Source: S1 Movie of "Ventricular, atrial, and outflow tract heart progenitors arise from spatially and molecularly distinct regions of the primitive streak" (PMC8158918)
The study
The authors use genetic lineage tracing, single-cell RNA sequencing and live imaging in gastrulating mouse embryos to ask when and where in the primitive streak the precursors of the different heart regions arise.

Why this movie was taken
To track single labelled cells in a living, cultured embryo. The embryo carries T-nGFP-CreERT2 and the R26R mTmG reporter; tamoxifen was given at around E6.5 (overnight mating). T is expressed in the primitive streak. Green is mainly membrane GFP, permanently marking cells that expressed T when tamoxifen was active, and their descendants; the T allele also encodes a nuclear GFP. Grey appears to be transmitted light (not described in the paper). Two-photon imaging; the Fig 10 images are maximum projections of 37 sections 5 µm apart (185 µm), one frame every 6 min 30 s. One panel, no printed clock or scale bar; the embryo's orientation is not stated for this file.

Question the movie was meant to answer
What paths do the labelled cells take through the embryo, and does a cell's path or final position relate to when and where it starts?

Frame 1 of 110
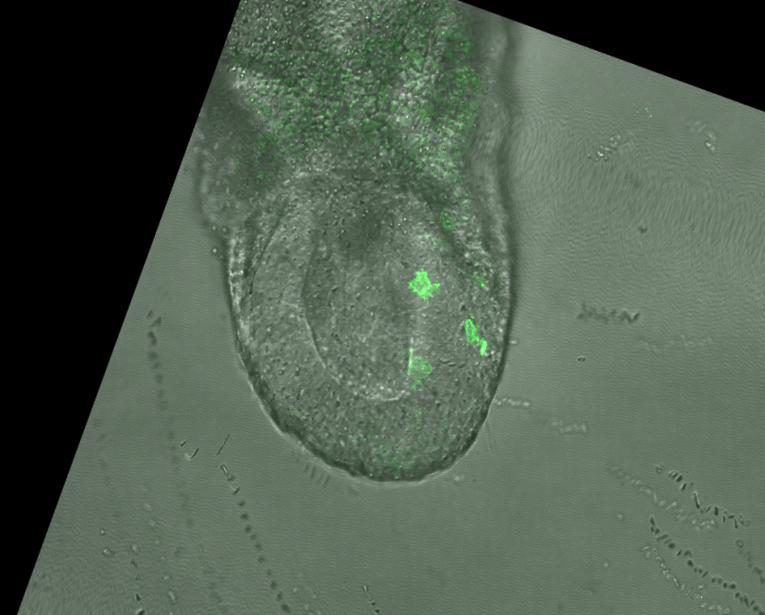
This is a cultured mouse gastrula: a cup of epiblast around the amniotic cavity, wrapped in visceral endoderm, with extraembryonic tissue above. At the primitive streak, epiblast cells switch on T, loosen their epithelial junctions and ingress. They then spread as mesoderm between epiblast and endoderm. From other work, early mesoderm leaving the streak supplies extraembryonic tissue and heart precursors, which travel around the embryo's side toward the anterior. Tamoxifen let Cre recombine the reporter in a few T-expressing cells, so membrane GFP now marks them and their descendants whether or not they still express T. The experiment asks whether where and when a cell starts predicts its route and destination.

At the start, the embryo is an intact cylinder with its cavity open, and labelling is sparse enough to follow individual cells. A compact, irregular-edged body, small enough to be one cell, lies partway up the cylinder. An elongated body of similar size lies nearer the outer wall, and a fainter group has a bright straight edge beside the cavity outline. All three sit in the same half of the embryo, so the streak may be on that side. That is a weak guess, because so few cells are labelled, they may already have left the streak, and projection hides each cell's layer. The weak speckle in the extraembryonic region may be autofluorescence or dim labelled cells.

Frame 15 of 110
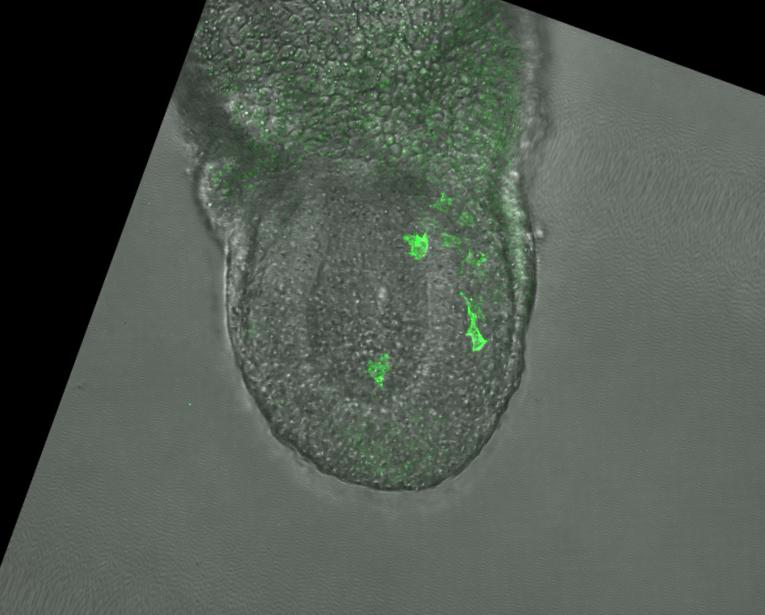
Over about 90 minutes, the labelled cells follow different courses, as expected of mesoderm migrating individually rather than as a rigid sheet. The bright upper cell moves proximally, toward the extraembryonic border, and for about 20 minutes sends a process sideways across the cavity outline before drawing it in. Beside the outer wall, the elongated cell advances little but stretches along the embryo's long axis, drawing out a thin proximal process. This probably reflects actin-driven protrusion between epiblast and endoderm.

The lower group cannot be followed securely. It loses its straight border on the cavity, fades out over about 20 minutes, and is back one frame later inside the cavity outline; the bright upper cell dims and returns with it. A change in the embryo's pose or imaged depth explains both, so neither ingression nor migration can be read from that jump.

Nearer the extraembryonic border, several dim cells become distinct; they may be arriving, accumulating reporter or entering the imaged depth. A faint spot also comes and goes beside the opposite wall, and a diffuse signal emerges at the distal tip as the background falls. It could be nuclear GFP from cells still expressing T, so the streak's side stays open.

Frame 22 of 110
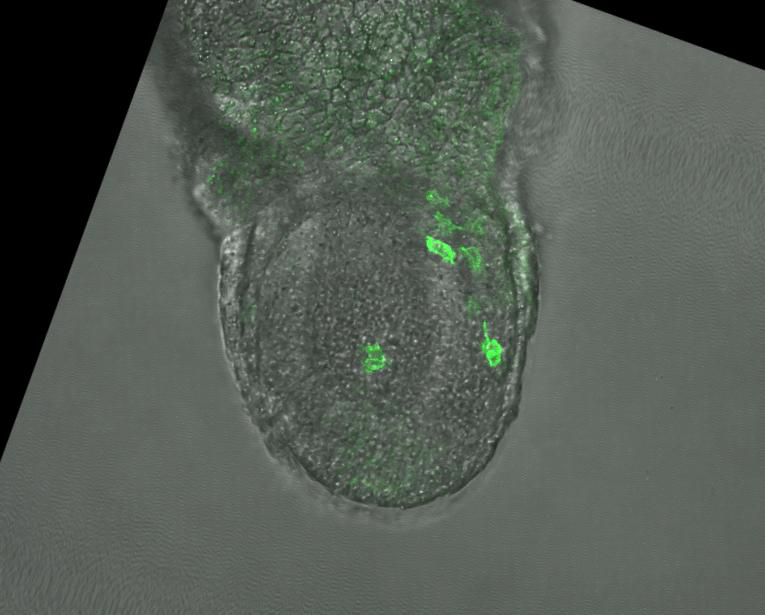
Labelled cells keep moving separately over these 45 minutes, alternately stretching and compacting as migrating mesoderm does, rather than advancing steadily. Beside the outer wall, the stretched cells draw in toward their distal end, gathering into a compact body nearer the wall and leaving only a thin proximal strand. I read that process earlier as a protrusion, but it now looks more like a trailing tail, with actomyosin contraction probably pulling in the rear.

The bright upper group stops its proximal climb and shifts toward the outer wall, tightening into a smooth, elongated outline among the dimmer cells. Those neighbours now show clearer membranes and fine processes, so they are probably migrating too.

The lower group first breaks into rounded spots, then two pieces, and ends as two adjoining membrane outlines. Division is possible, but two neighbours rearranging would look similar. The embryo also shifts and the cavity outline fades, so small displacements may partly reflect tilting.

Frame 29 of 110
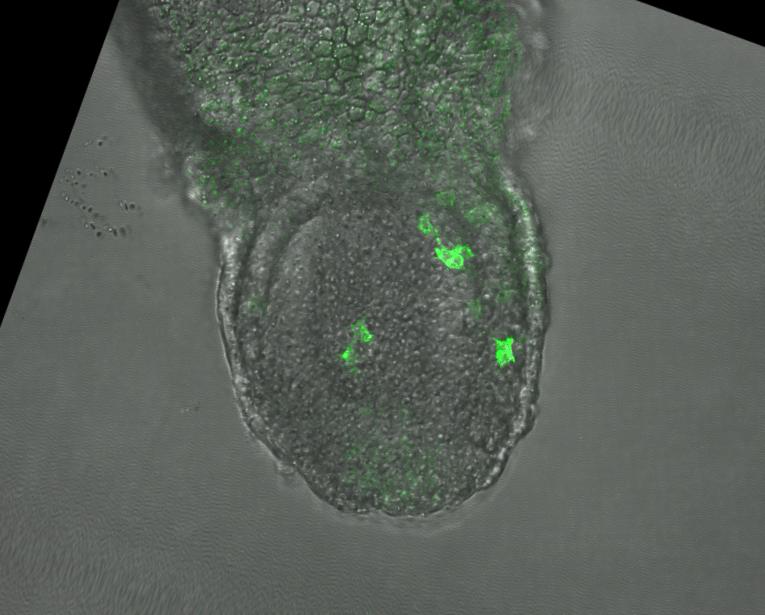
The labelled cells keep reshaping and changing neighbours more than they travel, as migrating mesoderm does when polarity is not fixed. Beside the outer wall, the cells stretch proximally once more, then lose the strand and become a compact body with several short corners. This fits rear retraction followed by new protrusions, but with so little net advance the strand cannot be firmly called a tail.

The lower pair first compacts, then pulls apart obliquely over the last 15 minutes or so and shifts slightly proximally, away from the presumed streak side. That confirms at least two bodies able to part, although whether they are sisters remains unclear.

Nearer the extraembryonic border, the bright cell broadens against a dimmer neighbour and extends a thin link toward another labelled cell. They probably touch through protrusions, though projection could make cells at different depths appear joined.

A faint spot along the opposite wall becomes clearer; it could be a dim T-lineage cell or autofluorescence.

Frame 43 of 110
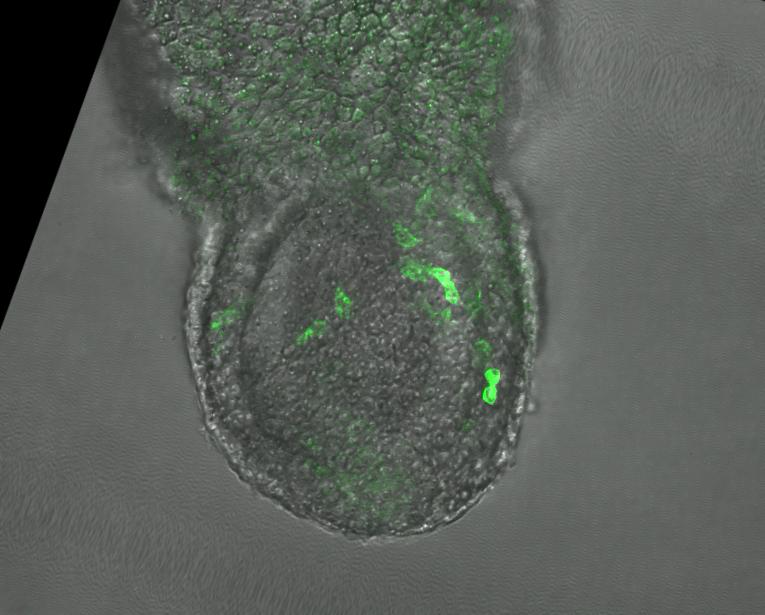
Two labelled cells probably divide within these 90 minutes, so the mesoderm is proliferating as it migrates. The bright upper cell pulls in its corners, becomes a smooth oval and, one frame later, is pinched into two lobes about 25 minutes into the interval. The lobes lengthen end to end into a slender band, which then bends as dimmer labelled neighbours become distinct around it. About an hour later the bright body beside the outer wall does the same: it loses its corners, puts out a brief extension, rounds up, then resolves into two adjoining rounded outlines stacked along the embryo's long axis. Rounding followed by a dumbbell fits mitosis and cytokinesis, and in each case the labelled area hardly changes, as expected if one cell splits. Two cells already in contact could still have slid apart.

The lower pair swings, draws closer, then separates further while moving proximally even as the embryo's tip shifts the other way, so this is not simple drift.

On the opposite side, the faint spot becomes a brighter, multi-part patch between the outer endoderm and the epiblast, so autofluorescence now looks unlikely. These may be migrating mesoderm or cells accumulating reporter; their presence there further weakens any placement of the streak based on labelling in one half.

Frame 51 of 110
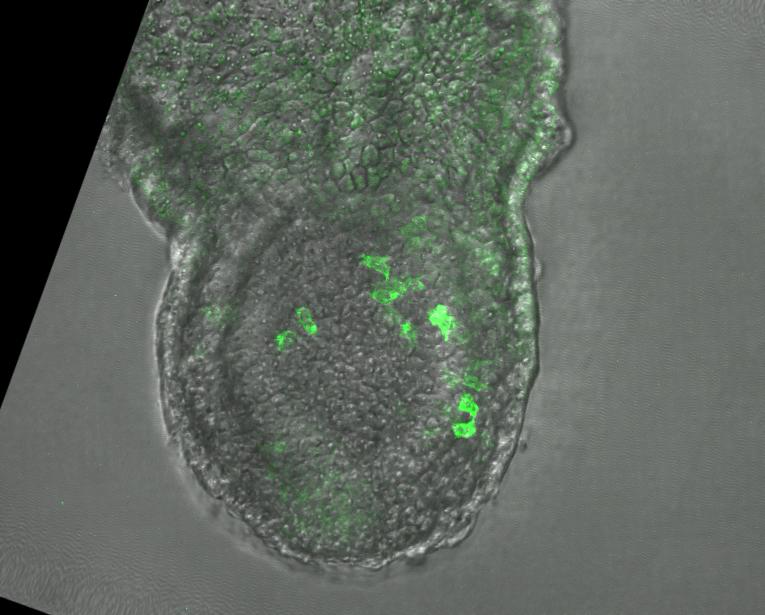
The probable daughters beside the outer wall respread after division: over these 50 minutes their rounded bodies become angular and open a gap between them, yet stay joined on one side. Continued contact fits young sisters whose adhesions, or a remaining midbody, hold them together while actin-based edges re-form, although it does not prove shared descent. Their shift inward from the wall coincides with an abrupt change in the embryo's pose or focus, so it may not be migration.

Farther proximally, the bright slender band shortens into a thick, knobbly body, while its dimmer neighbours separate from it, elongate and link by fine processes into a branched chain. The local gap widens, so these cells are probably rearranging individually. The lower pair remains close, one member lengthening with a clear membrane outline.

On the opposite side, the patch splits in two, then fades. Recombined membrane GFP should persist, so depth or tilt probably explains this, and its earlier brightening need not have been reporter accumulation.

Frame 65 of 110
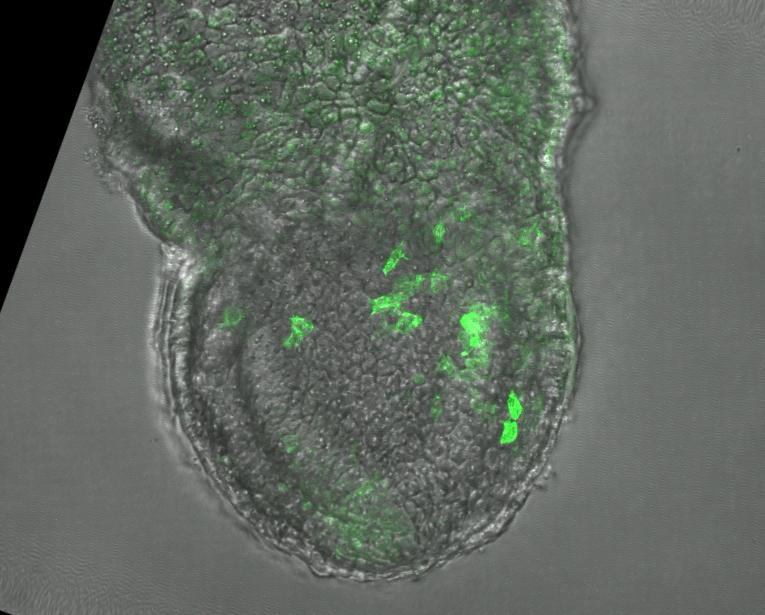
The labelled upper cells are dispersing while keeping transient contacts, as individually migrating mesoderm would. Over about 90 minutes their branched chain loosens into separate spindle-shaped and angular cells, the most proximal nearing the extraembryonic border. The bright knobbly body broadens, then extends distally among dimmer labelled cells. Projection hides whether they touch.

The probable daughters beside the outer wall stay together: their gap closes, and they become two tapered cells meeting at a narrow point. Their displacement mostly matches the embryo's gradual widening, through growth or tilt, so tissue may carry them rather than active migration.

The lower pair draws back together and ends as an angular, joined shape with little net advance. Its earlier separation was therefore reversible, probably through shifting protrusions and adhesions.

On the opposite side, a dim cell persists and finally shows a membrane-like outline. This supports depth or tilt, rather than lost reporter, as the cause of the patch's earlier fading.

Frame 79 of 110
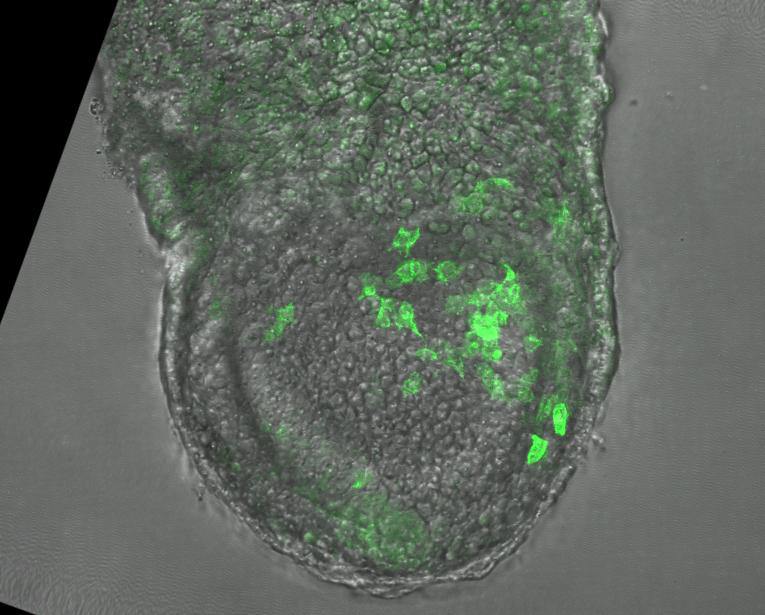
The labelled mesoderm keeps spreading as individual cells. Over these 90 minutes the bright knobbly body opens into many membrane outlines, so it is now several overlapping cells. One sends a pointed process proximally, while dimmer cells become distinct on its distal side. The labelled area nearly doubles without the labelled membranes becoming brighter. Migration, division or tilt could each add to this count: the embryo widens and the tissue border beside the outer wall sharpens.

The probable daughters part. They stay in contact for about 30 minutes, then separate and remain apart, so the contact seen after division was temporary and they can now take independent paths.

The chain's spindle-shaped cells become broad and angular as they shift proximally. Near the extraembryonic border, a dim group spreads with an arched edge, probably contributing to extraembryonic mesoderm. The lower pair, now one oblique, elongated shape, shifts toward the opposite wall by about a cell's width at most. The other labelled cells move away with the widening side, so much of the growing separation is probably tissue carrying them apart rather than the pair's own migration. Its destination remains unknown.

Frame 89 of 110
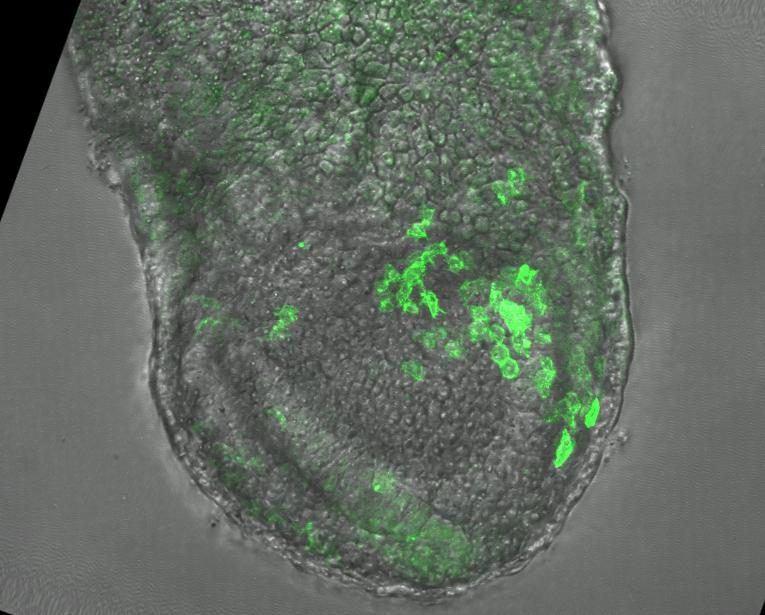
The labelled mesoderm is proliferating while it disperses, with several chain cells probably dividing within these 65 minutes. The most proximal chain cell, angular with fine processes at first, rounds into a smooth ring for roughly 15 to 20 minutes, pinches into two lobes and ends as two angular bodies joined by a narrow bridge. That sequence fits mitotic rounding, cytokinesis and respreading. A second chain cell, at the end facing the opposite side, stays round for about 20 minutes and is then replaced by two touching bodies. A third rounds briefly, becomes two-part and draws out into a curved band that joins its neighbours, so the band may be two daughters rather than one stretched cell. The chain thus partly reassembles, and its earlier loosening was reversible.

At the distal edge of the bright cluster, a rounded cell gives way to two round outlines that now touch, probably another recent division, although neighbours could also have slid into view.

The outer-wall daughters stay apart and become slender along the wall, while dimmer labelled cells appear beside them. The lower pair holds its place as the opposite wall moves outward. On that opposite side, tissue layers and labelled spots become clearer, probably because tilt or growth exposes them.

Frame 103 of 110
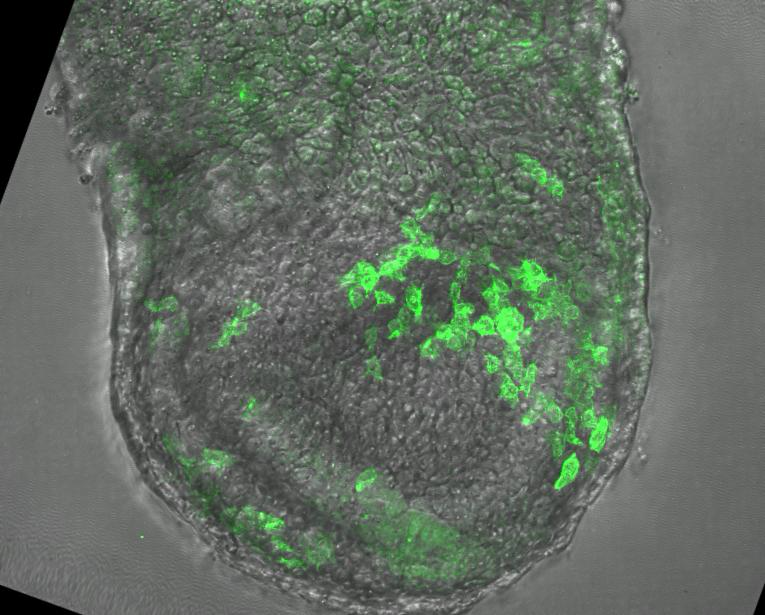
The labelled mesoderm spreads from separate groups into a loose, branching network while individual cells remain distinct. Over these 90 minutes the bright cluster opens further: angular cells fill the gap toward the chain, and others form a broken trail toward the outer-wall cells. The chain's far end advances toward the opposite side, but by about as much as the opposite wall itself moves, so growth, tilt and active migration cannot be separated. At the chain's proximal tip, the two probable daughters draw together into a spindle, which forks and then rejoins the chain.

The two touching round outlines become angular and part within about 15 minutes, fitting respreading after the division I suggested. The outer-wall daughters stay spindle-shaped and shift mainly with the growing tip.

The former lower pair also moves with the opposite wall, keeping about the same distance from it, so the tissue may simply carry it. Distally on that side, cells between epithelium and endoderm brighten and resolve into branched and elongated shapes, as migrating mesoderm would, though depth changes probably help reveal them. The adjoining epithelium's persistent diffuse signal could be nuclear GFP from active T, so the streak's side remains uncertain.

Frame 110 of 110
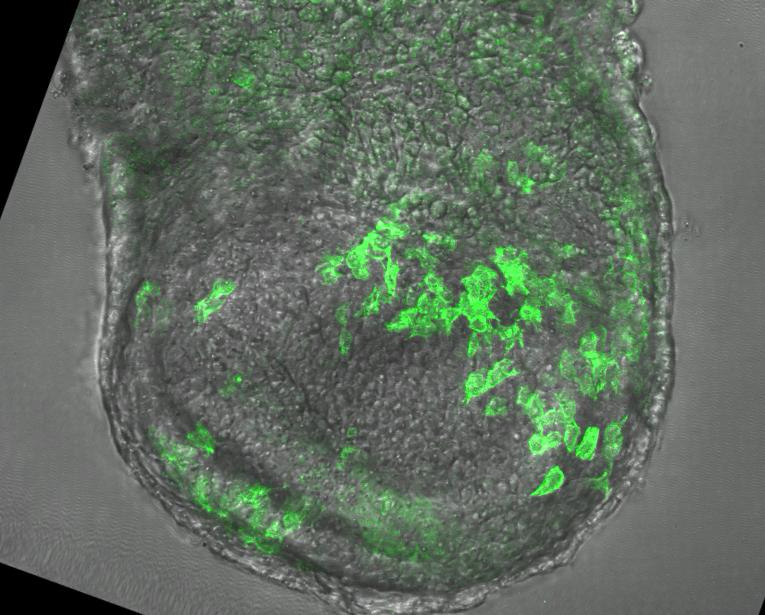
The labelled mesoderm ends the movie as a loose network still exchanging contacts. In the bright cluster, two smooth, rounded bodies sit side by side for 10 to 15 minutes, then give way to a star-shaped group with pointed processes reaching its neighbours. The two are already separate when this interval opens, so they are not daughters of a division seen here. Each may be rounding for mitosis, or both may be neighbours that briefly drew in their protrusions and then spread again. The trail toward the outer-wall cells breaks, leaving an oblique pair isolated from the cluster, where its cells lengthen in line.

The network, the outer-wall daughters and the former lower pair all shift toward the opposite side, as does the diffuse epithelial signal. Tilt or tissue movement therefore probably explains much of this. Membrane-outlined cells nearly fill a strip between epithelium and endoderm distally on that side, perhaps partly through depth changes.

Over nearly 12 hours, the initial groups kept distinct territories while individual cells dispersed, consistent with starting position influencing route. Heart fates cannot be read here.

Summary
In the gastrulating mouse embryo, T-expressing epiblast cells leave the primitive streak and spread as mesoderm between epiblast and endoderm. Recombined membrane GFP here marks some of these cells and their descendants. At the start, two bright bodies, each about the size of one cell, and a fainter group sit in one half of the embryo. By 3 h the upper cell has moved proximally and reshaped, while the lower group has resolved into a pair. The upper cell probably divides at about 3.5 h and the outer-wall cell at about 4.6 h; the outer-wall daughters respread by 5.4 h and separate at about 7.5 h. From 5 to 8.5 h the upper cells form a branched chain that loosens into separate cells, while the bright body opens into several. At about 9 to 9.5 h several chain cells round up and become two-part, probably dividing. By 11.8 h the labelled cells form a loose, branching network, with others beside the outer wall and on the opposite side. The embryo's projected width nearly doubles, so growth and tilt account for much of the apparent movement.

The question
Partly. The labelled cells take separate, winding paths, repeatedly reshaping and exchanging contacts (frames 29, 51, 89). Starting position appears to matter: the outer-wall cells stay near their wall, the upper group spreads proximally and laterally, and the lower pair ends nearer the opposite side (frames 1, 29, 51, 110). The pair's journey is mostly relative, however: its distance from the opposite wall stays roughly constant while the embryo widens on the other side, so tissue may carry it. Initial continuity of the lower group is not secure, because it vanishes and returns when the imaged depth or pose changes (frames 13, 14). Start time cannot be related to destination, since no cell is clearly seen leaving the streak, whose side remains uncertain. Projection and tilt also blur real routes, and heart or extraembryonic fates are not marked. Three-dimensional tracks corrected for tissue movement are needed.

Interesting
1. The outer-wall daughters probably stay in contact for about three hours before parting (frames 43, 51, 71, 89). In other mouse embryos, mesoderm sisters stay linked by thin projections for hours (PMC6450669), and 63% keep contact just after division (PMC12170898). Persistent adhesion or a midbody could delay independent migration here. Confidence is moderate; nuclear tracking plus midbody and cadherin reporters would test it.

2. The labelled population expands from a few cells to dozens in under 12 hours (frames 1, 89, 110). The labelled area grows about 20-fold while labelled membranes keep a similar brightness, which is probably faster than division alone allows. Arrival, late recombination, reporter accumulation or depth changes could contribute; one abrupt rise coincides with a change of pose or focus (frames 44, 45). Confidence in the increase is high, in its cause low. Whole-embryo light-sheet lineage tracking, with varied tamoxifen timing, would separate these.

3. A diffuse signal is present at the distal tip from about the first hour and later lies within thick epithelium, with membrane-outlined cells nearby (frames 10, 29, 51, 89, 110). It could be nuclear GFP from T-expressing cells in the distal streak or node region, which would help orient the embryo. Confidence is low; staining the same embryo for T and FOXA2, with a nuclear dye, would test it.

